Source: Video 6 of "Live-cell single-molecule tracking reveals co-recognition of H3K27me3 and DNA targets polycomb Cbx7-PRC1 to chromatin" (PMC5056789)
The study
The authors track single molecules of Polycomb Cbx proteins (Cbx2, 4, 6, 7 and 8) in living mouse embryonic stem cells, combined with genetic changes and biochemistry, to study how these proteins are targeted to chromatin.

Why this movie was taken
It is one of a set of recordings, one per Cbx protein, made in wild-type (PGK12.1) cells to measure diffusion and sort molecules into mobility classes. Cbx7 carries an N-terminal HaloTag, is stably integrated and is expressed at basal level without doxycycline; the cells also have their own untagged Cbx7. Sparse HaloTag molecules are labelled with the dye Janelia Fluor 549 (shown in green), so individual spots are meant to be single HaloTag-Cbx7 molecules. Nothing else is labelled and no nuclear outline is drawn. Single panel, inclined (HILO) illumination, 2D view of 3D motion. 30 ms exposures without a dark interval; the printed clock runs from 0 to 14970 ms. Scale bar 2 µm.

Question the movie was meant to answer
How do individual HaloTag-Cbx7 molecules move, or not move, in wild-type cells over tens of milliseconds to seconds?

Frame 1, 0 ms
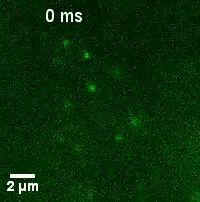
Cbx7 is a chromatin-reading subunit of canonical PRC1, the Polycomb complex that compacts chromatin and helps silence developmental genes in embryonic stem cells. From other work, its chromodomain recognises H3K27me3, the mark laid down by PRC2, its C-terminal Pc box joins it to Ring1b, and contacts with nucleic acid probably add to its affinity. A Cbx7 molecule should therefore alternate between searching the nucleoplasm and pausing on chromatin. The recording probes that cycle: a bound molecule should stay put apart from slow chromatin jiggle, whereas one diffusing at a few µm²/s would travel over half a micrometre in one 30 ms exposure and blur.

At time zero, a handful of HaloTag-Cbx7 molecules are detectable, scattered over several micrometres, plausibly within one nucleus, though no outline confirms it. Three or four form compact spots roughly half a micrometre wide, so they moved little during this exposure and are candidates for chromatin-bound Cbx7. Another is broader and fainter-edged, as expected for a moving molecule, but also for one out of focus. The weak haze probably combines fast or defocused molecules with background. The untagged Cbx7 is invisible, so these spots are a sparse sample, and only the following frames can tell binding from slow diffusion.

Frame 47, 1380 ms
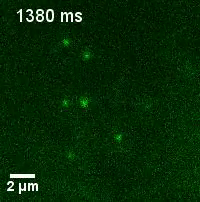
Three Cbx7 molecules stay put while others come and go, separating stable chromatin association from mobility. The upper pair and the lower molecule are present in every exposure and keep their positions to within about 0.2 µm for 1.38 s, whereas free diffusion at even 1 µm²/s would typically carry a molecule about 2 µm. They are therefore probably bound for more than a second, although the movie cannot say whether H3K27me3, PRC1 partners or nucleic acid holds them. Two dimmer Cbx7 molecules are also held, probably slightly out of focus: one from the start until it vanishes abruptly near 1.25 s, and one below the group from about 960 ms.

A fourth molecule, faint at the start, is present at its site almost without interruption but roams by up to about 0.4 µm, two to three times as widely as the anchored ones. Mobile chromatin or loose, confined motion fits best, although replacement by a neighbour is not excluded.

The bright central Cbx7 had already left by the next exposure, so its compact shape was not proof of binding. Most other compact spots are brief, and one has newly appeared beside the fourth molecule. Movement through the focal plane, blinking or bleaching could explain this turnover.

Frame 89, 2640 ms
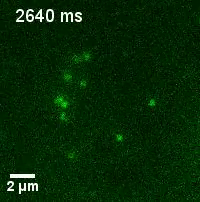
Cbx7 continues to sort into long-held and transient molecules, with one long stay ending and new ones beginning. The outer member of the upper pair stays at its site until 2460 ms and then vanishes in a single step, as expected for one molecule that unbinds, bleaches or blinks off after at least 2.5 s. Its partner, the lower molecule and the dim one below the group persist.

Another Cbx7 reaches the far side at about 1890 ms and stays within about 0.3 µm through 2640 ms, a likely new capture on chromatin. A second arrives near the centre of the group at 2520 ms and holds within 0.1 µm through 2640 ms, too briefly to be sure. Near the lower molecule, a Cbx7 passes at 1560-1710 ms and again at 1860-2010 ms, moving between exposures. These are better read as brief visits than as blinking at one site.

The fourth molecule keeps its place throughout, while a second Cbx7 seen about 1 µm away at 2280-2370 ms merges with it at 2400-2490 ms and separates again. The swollen signal and later doublet are therefore a passing encounter. Shared Polycomb-rich chromatin or chance overlap could explain it. Other diffuse spots nearby may be mobile or defocused molecules.

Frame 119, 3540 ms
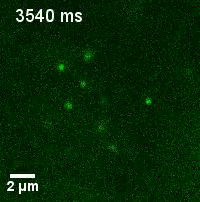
Cbx7 now shows its full range of behaviour: molecules stay anchored, a long-lived association ends, and mobile molecules pass a loosely held one. The upper molecule and the one just below it hold to within about 0.2 µm throughout, probably on chromatin. The lower molecule, present since time zero, is at its site in every exposure to 3480 ms and gone by 3510 ms, so it was probably bound for at least 3.5 s before release or bleaching; a fainter spot about 1 µm away at 3540 ms could be it or another Cbx7.

The far-side molecule holds through 3360 ms and is missing for one exposure. A Cbx7 then reappears close by and settles about 0.3 µm from the old position. A brief release and recapture would produce this, but so would replacement by a neighbour.

Around the fourth molecule's site, other Cbx7 molecules approach, overlap and leave, forming about four spots over 2 µm at 2940 ms. A signal stays within about 0.3 µm of the site in almost every exposure meanwhile, and is alone there from 3390 ms. One loosely held resident with passing visitors is therefore the simplest reading, though crowding could hide an exchange of molecules. Polycomb-rich chromatin may draw such visits, or they may be chance.

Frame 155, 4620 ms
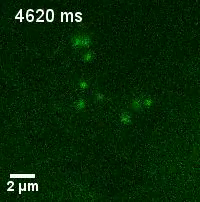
Cbx7 completes what looks like one full binding episode here, while other molecules stay anchored. Below the main group, a bright, compact Cbx7 appears at about 3600 ms, holds within about 0.1 µm through 4410 ms and disappears in one step. It was probably captured on chromatin for 0.8 s before release, bleaching or blinking off. A neighbour about 1 µm away also stays within about 0.2 µm, but for only about 0.2 s.

The upper Cbx7 and the one just below it keep their sites throughout, extending their likely bound state by another second. The far-side Cbx7 also stays within about 0.1-0.2 µm, so the signal that returned there now looks stably bound.

The fourth molecule also remains, dimming and brightening within about 0.3 µm of its site until 4530 ms, when a 4.5 s occupancy of that spot ends. A second Cbx7 passes beside it at 4260-4350 ms, producing the broad doublet. The spot 1 µm away at 4620 ms follows two empty exposures and may be the departed molecule or another. About 1 µm beyond the upper molecule, a Cbx7 lingers from 3810 ms, shifting by up to about 0.4 µm, and a second joins it from 4350 ms; both are dim and broad, so probably slow and out of focus. Other broad spots at 4620 ms are probably mobile or defocused Cbx7.

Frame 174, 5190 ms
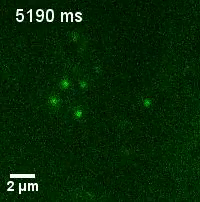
Cbx7 here shows three mobilities side by side: anchored, slowly wandering, and too fast to follow. The molecule just below the upper one and the far-side molecule stay within about 0.1 µm throughout, so both probably remain bound. The upper Cbx7 is present to 4890 ms and absent from 4920 ms. It had been at its site in every exposure since time zero, so it was probably bound for at least 4.9 s before release, bleaching or blinking.

By 4920 ms a Cbx7 appears about 2.7 µm from the central anchored molecule, and successive positions shift about 0.4 µm every 90 ms, to within 1.5 µm of it by 5190 ms. If this is one molecule, it diffuses near 0.5 µm²/s, perhaps slowed by brief chromatin contacts; its consistent direction over three steps could be chance. A neighbour shifts about 0.6 µm between 5100 and 5190 ms, while another, newly arrived, keeps its place from 5100 ms. Mobile spots lower down vanish or smear by 4800 ms.

The broad signal beyond the upper site is two dim Cbx7 spots about half a micrometre apart that stay together to about 5010 ms. One has left by 5190 ms; the other is faint but still near its place. They are better read as defocused, slow Cbx7 than as fast diffusion.

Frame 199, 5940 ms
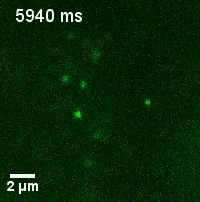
Cbx7 keeps its three mobilities, and the slow class now looks locally restrained, with stops between moves. The central and far-side molecules, with the newcomer below them, stay within about 0.1 µm for another 0.75 s, so the newcomer was probably captured on chromatin. Two dim Cbx7 spots beyond the group also hold their places to at least 5820 ms, probably bound but out of focus.

The wandering Cbx7 takes 30 ms steps of up to 0.6 µm until about 5700 ms, then smaller ones, and from 5850 to 5940 ms stays within about 0.1 µm. It ends only 0.4 µm from its 5190 ms position, so its earlier straight run did not persist; weak chromatin contacts or confinement could explain this, as could chance. Its neighbour roams within about 1 µm, drifts against the newcomer by 5880 ms and is no longer separable after that.

Near the former upper site, a Cbx7 smears at 5310 ms, sharpens by 5430 ms and lingers within about 0.3 µm from 5460 to 5640 ms before moving off in larger steps. If one molecule, it paused for about 0.2 s, suggesting a brief contact with chromatin. Others appear only transiently.

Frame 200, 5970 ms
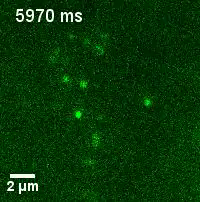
Cbx7 sorts into held and mobile molecules even between these back-to-back 30 ms exposures, where a spot can be linked to its successor more securely than across longer gaps. The central and far-side molecules, and the newcomer below them, shift by less than 0.1 µm, consistent with continued chromatin binding. The former wanderer is equally still, now for five exposures in a row since 5850 ms. At its usual 0.5 µm²/s, four such small steps together would be rare, so a short contact with chromatin is likely, although so short a stillness does not show stable binding.

The Cbx7 near the former upper site moves about 0.5 µm and is drawn out over roughly 0.7 µm, suggesting motion during the exposure. If one molecule, that step corresponds to about 2 µm²/s, a rough value. Lower down, a broad Cbx7 shifts about 0.4 µm and lengthens to about 1 µm, while a faint smear newly appears above the wanderer. Both are probably searching the nucleoplasm, though defocus or overlapping molecules could also broaden them.

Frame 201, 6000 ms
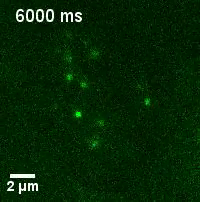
Cbx7's former wanderer moves again, so its contact was brief. It shifts about 0.3 µm while the central, far-side and newcomer molecules shift by less than 0.1 µm, so whole-nucleus drift or localisation error is an unlikely cause. After five exposures within 0.1 µm, this looks like release from a hold of roughly 0.12-0.15 s, too short for the long-lived class; a run of small diffusive steps is possible but unlikely. The single displacement corresponds to roughly 0.8 µm²/s, near its earlier slow-diffusion estimate.

The Cbx7 near the former upper site moves another 0.5 µm or so, again consistent with about 2 µm²/s, but appears rounder, so its shape varies between exposures. The broad lower molecule shifts again and tightens, through slower motion or better focus. The faint smear above the wanderer reappears about 1.2 µm away: either fast diffusion near 10 µm²/s or a different Cbx7. Another Cbx7 newly appears between the newcomer and the broad lower molecule. The dim lowest one drops below detection, which for so faint a signal need not mean that it left.

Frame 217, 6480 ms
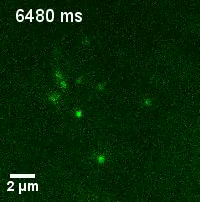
Cbx7 loses a long-held chromatin contact here while another seems to form. The central Cbx7, present since 2520 ms, is still at its site at 6150 ms and absent from 6180 ms, so it probably stayed bound for at least 3.6 s before release, bleaching or blinking. A dim spot about 0.5 µm away at 6480 ms need not be the same molecule.

The newcomer and far-side molecules remain anchored, as does the outer dim Cbx7. Mobile Cbx7 nears the newcomer, overlaps it from about 6180 ms, sits about 0.4 µm away at 6330 ms and 0.9 µm at 6390 ms, leaving the newcomer in place. This may be a brief shared-chromatin encounter, or chance overlap at different depths.

Lower down, a Cbx7 appears at 6300 ms and holds within about 0.1 µm through 6480 ms, probably newly captured; its companion keeps shifting by 0.2-0.7 µm, then disappears. The wanderer moves in steps of up to half a micrometre, then stops again, keeping within about 0.1 µm for six exposures from 6210 to 6360 ms before leaving. Such repeated short stops suggest stop-and-go contact with chromatin rather than uniform slow diffusion, if one molecule has been followed throughout.

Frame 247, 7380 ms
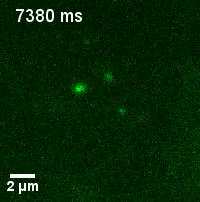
Cbx7 loses its remaining bright, long-held contacts here, while a recent capture completes a visible stay of about a second. The newcomer keeps its site to 6840 ms and the far-side molecule to about 6900 ms, after probably 1.8 s and 3.4 s bound. Because the lower Cbx7 stays sharp and in place, a general focus shift is unlikely; release, bleaching or blinking fit better. At the far side, a second signal is already beside the anchored one at 6870 ms and lies about 0.9 µm away at 6900 ms, while the site is still dimly lit. The spot there at 6930 ms is therefore more likely a passing Cbx7 than the released molecule, though the two cannot be separated.

The lower Cbx7 stays within about 0.1 µm from 6300 to 7260 ms and then vanishes, making this a probable stay of nearly 1 s. The outer dim one persists, probably still bound.

Mobile Cbx7 keeps rearranging around the wanderer's region, but none is seen there at 7380 ms. A bright, broad Cbx7 signal appears near the former central site at 7260 ms and remains within about 0.5 µm through 7380 ms, suggesting slow, confined movement. Two other molecules are new in position. With fewer spots overall, bleaching probably shortens these apparent residence times.

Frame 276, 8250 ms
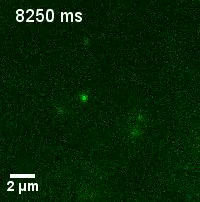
Cbx7 makes new chromatin contacts here while most other visible molecules keep moving. At one edge of the group, a Cbx7 arrives at about 7560 ms and holds within about 0.2 µm through 8250 ms, so it was probably captured. Mobile neighbours pass it: the signal is broad at 7800 ms, and another Cbx7 lies about 1 µm away at 7530 ms and again from 8100 ms, shifting by several tenths of a micrometre between exposures. They may be sampling nearby chromatin, or passing by chance. A dimmer Cbx7 on the opposite side of the group also keeps its place for most of the time from 7890 ms, probably bound but out of focus.

The bright Cbx7 signal stays near its place to 7470 ms. A dimmer spot then holds about 0.7 µm away from 7500 to 7590 ms, so one molecule may have moved and stopped, although replacement is possible. Another bright, compact Cbx7 arrives at 8160 ms and holds within about 0.1 µm from 8190 to 8250 ms, a possible new contact.

The outer dim Cbx7 is undetectable from 7650 to about 8070 ms, then returns within about 0.1 µm at its former brightness. Blinking of a bound molecule fits best; a shift in depth or rebinding is less easily reconciled with the identical brightness, but not excluded.

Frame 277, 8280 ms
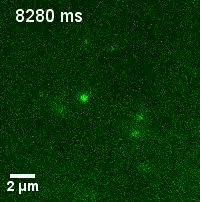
Cbx7 is mostly held in place across this single exposure step: the bright compact molecule, both members of the pair at the group's edge and the outer dim one each shift by less than about 0.1 µm. A molecule diffusing at 1 µm²/s typically moves about 0.35 µm in 30 ms and has less than a one-in-ten chance of a step this small. The bright Cbx7 has now made three such small steps since 8190 ms, so it is probably touching chromatin, although this could still be a very brief contact like the wanderer's.

At the edge, the probable capture continues. Its neighbour barely moves in this step, but it had been shifting by several tenths of a micrometre between exposures until 8220 ms. One still step does not show that it is bound. Their apparent brightening comes with a higher background, so it does not show recruitment.

A faint, broad Cbx7 signal newly appears nearly 3 µm below the pair, and a weaker one beyond the group. These are probably mobile or defocused molecules, though both are close to the noise.

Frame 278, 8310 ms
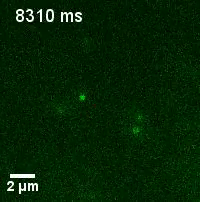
Cbx7 remains mostly chromatin-held over this 30 ms step, but one member of the edge pair moves. The lower of the two shifts about 0.25-0.3 µm toward its partner while the partner stays within about 0.1 µm, so whole-nucleus drift is unlikely. If this is one molecule, the step corresponds to about 0.6 µm²/s, fitting the slow movement it showed before its single still step, although its broad, noisy signal makes the position uncertain. A mobile Cbx7 lingering beside a bound one is the simplest reading of the pair.

The bright Cbx7 stays compact and shifts only about 0.15-0.2 µm. A molecule diffusing at 1 µm²/s would rarely take so many small steps in a row, so a contact with chromatin remains likely, with some chromatin jiggle. The outer dim Cbx7 also holds its place.

The faint, broad signal below the pair is no longer detectable, as expected for a fast or defocused molecule, or for noise. Background and most spots dim together, so this dimming does not show release.

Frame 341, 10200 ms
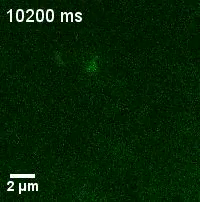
Cbx7 loses its last longer contacts here, and the molecules that follow stop only briefly between moves. The outer dim molecule keeps its site to about 8760 ms and then vanishes, probably bound for 0.7 s after its return. The dim Cbx7 on the opposite side holds to 8970 ms, about 1.1 s. At the edge, the capture is no longer distinct after 8310 ms and its mobile neighbour drifts away.

The bright Cbx7 can be followed between exposures. It stays in place to 8370 ms, moves about 1.3 µm in 120 ms, stops within about 0.2 µm from 8490 to 8640 ms, then moves another half micrometre and fades. If one molecule, it made two contacts of roughly 0.15-0.2 s with slow movement between them. A dimmer signal then lingers within about half a micrometre of its last position to about 9270 ms, perhaps the same molecule in poorer focus.

A very bright, compact Cbx7 at 9210-9240 ms is gone by the next exposure, showing that sharpness is not retention. Two further stops of about 0.15 s, half a micrometre apart, occur at 9420-9570 and 9600-9720 ms and could be one molecule. Only two broad Cbx7 signals remain at 10200 ms, fitting mobility or defocus, with bleaching probably thinning the population.

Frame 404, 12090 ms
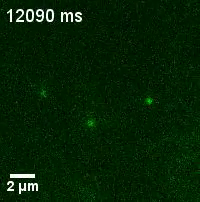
Cbx7 is mostly mobile as it passes through the imaged plane, and any pauses are short until one probable capture begins at the end. Only one very faint signal is left at 10500 ms. From 10530 ms a Cbx7 is seen in most exposures, but usually shifts by several tenths of a micrometre to over 1 µm in 30 ms, as expected for molecules diffusing at about 1-10 µm²/s. One signal at 11460 ms is drawn out over about 1.5 µm, fitting fast diffusion within the exposure, or two neighbours.

Some slow down. A bright Cbx7 stays within about half a micrometre from 11190 to 11400 ms while still shifting, suggesting loose or confined motion, and another holds within about 0.1 µm for four exposures from 11580 to 11670 ms, perhaps a contact of a tenth of a second.

From 12000 ms a compact Cbx7 holds within 0.1 µm for four exposures, probably on chromatin. It lies about 0.1 µm from the far-side site vacated at 6900 ms, but with so many stays a coincidence that close could easily be chance. Its capture, with two other molecules in view at 12090 ms, shows that the earlier decline was partly fluctuation. Bleaching probably depletes bound molecules, which remain in the light, while unbleached mobile ones drift in, so this mobile bias need not mean Cbx7 binds less.

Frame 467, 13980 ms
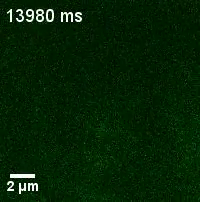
Cbx7 makes at least two probable short chromatin contacts here, then all clearly visible molecules disappear. The compact outer Cbx7 keeps its site in every exposure to 12480 ms, about 0.5 s in all, so it was probably bound. At 12510 ms a spot lies half a micrometre away, and from 12600 to 12750 ms one stays within about 0.2 µm some 0.9 µm from the first site. If one molecule, it let go, hopped and stopped again before being lost.

A second Cbx7 moves toward the group's lower side from 12180 ms in shrinking steps, then holds within 0.1 µm from 12420 to 12630 ms. It looks like a molecule slowing into a contact of about 0.2 s, although it could also be moving in depth.

The spot near the outer site at 13020 ms is probably a different Cbx7, because it can be followed there from nearly 3 µm away starting at 12780 ms. About seven molecules are visible at 12420 ms, but later ones are fewer and mostly mobile. A bright one at 13290-13410 ms stays within about half a micrometre, then is gone, and another at 13800-13920 ms moves by up to 0.9 µm between exposures.

At 13980 ms only haze remains. Bleaching probably contributes, but chance or defocus could also empty one view, so this is not evidence of wholesale release.

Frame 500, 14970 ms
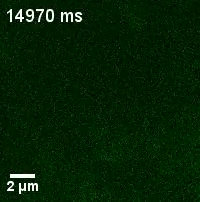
Cbx7 ends the recording in its searching mode: molecules keep entering and leaving the imaged plane, and none is held for long. The emptiness at 13980 ms was at least partly chance, since a Cbx7 signal over 1 µm long is present at 14160 ms. It is two neighbours or motion within the exposure; one compact spot then shifts by about 0.1-0.4 µm per exposure to 14250 ms and is gone by 14280 ms.

The three compact spots at 14640 ms are not bound. Two have plausible partners in the exposure before, about 0.5 and 1 µm away, and the first shifts about half a micrometre again in each of the next two, corresponding to roughly 2 µm²/s if one molecule. Sharp focus can therefore accompany fast movement. Several broader spots follow at 14820 ms. The nearest thing to retention is a Cbx7 that stays within about 0.4 µm from 14850 to 14940 ms, a tenth of a second of slow movement at most.

No clear molecule remains at 14970 ms, which need not be permanent. Across the movie, Cbx7 shows probable stays from about a tenth of a second to almost 5 s amid slow and fast movement. Bleaching probably thins the bound class, so this late bias toward mobility need not reflect weaker binding.

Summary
Cbx7, the chromatin-reading subunit of canonical PRC1, appears to alternate between searching the nucleoplasm and pausing on chromatin. From other work, H3K27me3, PRC1 partners and nucleic acid can all contribute to such pauses.

From 0 to about 6.9 s, several molecules were present at fixed sites in nearly every exposure, moving only 0.05-0.1 µm about them. The upper one lasted from 0 to 4890 ms, the outer one to 2460 ms, the lower one to 3480 ms, the central one from 2520 to 6150 ms, and the far-side site was held from about 3450 to 6900 ms. Many appeared or vanished in a single step, as expected of single molecules. Shorter stays occurred at 3600-4410, 5070-6840 and 6300-7260 ms. Beside them, slow molecules wandered with brief stops and others blurred or vanished between views.

Later stays were fewer and mostly shorter, such as 12000-12480 ms, and visible spots fell from about eight to two per exposure. Histone H2A, which stays on chromatin far longer than this recording, shows a similar loss of spots in its companion recording. Bleaching therefore probably limits many of these stays, and weaker binding cannot be inferred.

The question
Individual HaloTag-Cbx7 molecules show three behaviours. Some are held for up to almost 5 s. Some move slowly, near 0.5 µm²/s, with stops of 0.1-0.2 s; the wanderer and the bright molecule at 8160-8700 ms are the best examples. Others move at roughly 2 µm²/s or faster, seen in consecutive exposures near 14640 ms and in smears. Later work from another Cbx7 data set likewise separated bound, confined and free molecules, at about 40, 40 and 20% [PMC5970213].

The movie answers the question for movement, but true residence times and class fractions need many tracks and bleaching correction. That work estimated Cbx7 residence times of about 1 s and 10 s after such correction. Nothing here identifies what holds a molecule.

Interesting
1. The wandering Cbx7 (4920-6450 ms) stopped within about 0.1 µm at 5850-5970 ms and again at 6210-6360 ms, moving up to 0.7 µm per exposure between stops. At a uniform 0.5 µm²/s such runs would be rare, so weak, repeated contacts with chromatin are likely. Confidence is moderate, because the track was picked by eye and a neighbour could have been exchanged. Step analysis of many consecutive-frame tracks in chromodomain or nucleic-acid-binding mutants would test it.

2. The fourth site (0-4530 ms) was occupied almost continuously by a Cbx7 that roamed two to three times as widely as anchored molecules, while other Cbx7 molecules passed or overlapped it, as at 2400-3240 ms. It could be bound to unusually mobile chromatin or loosely held in a Polycomb-rich domain that also draws visitors. Confidence is low, since crowding could hide an exchange. Co-imaging Ring1b or Polycomb bodies, comparing visits with randomised positions, and removing PRC2 would test this.

3. Two signals returned to earlier sites. The outer dim Cbx7 was undetectable from 7650 to 8070 ms, then returned within about 0.1 µm at the same brightness, which favours blinking. A Cbx7 captured at 12000 ms lay about 0.1 µm from the far-side site vacated 5 s before. This could be rebinding at a favoured site, but with so many stays about one such coincidence is expected by chance. Fixed-cell blinking controls, 3D tracking and chromatin landmarks would separate these.

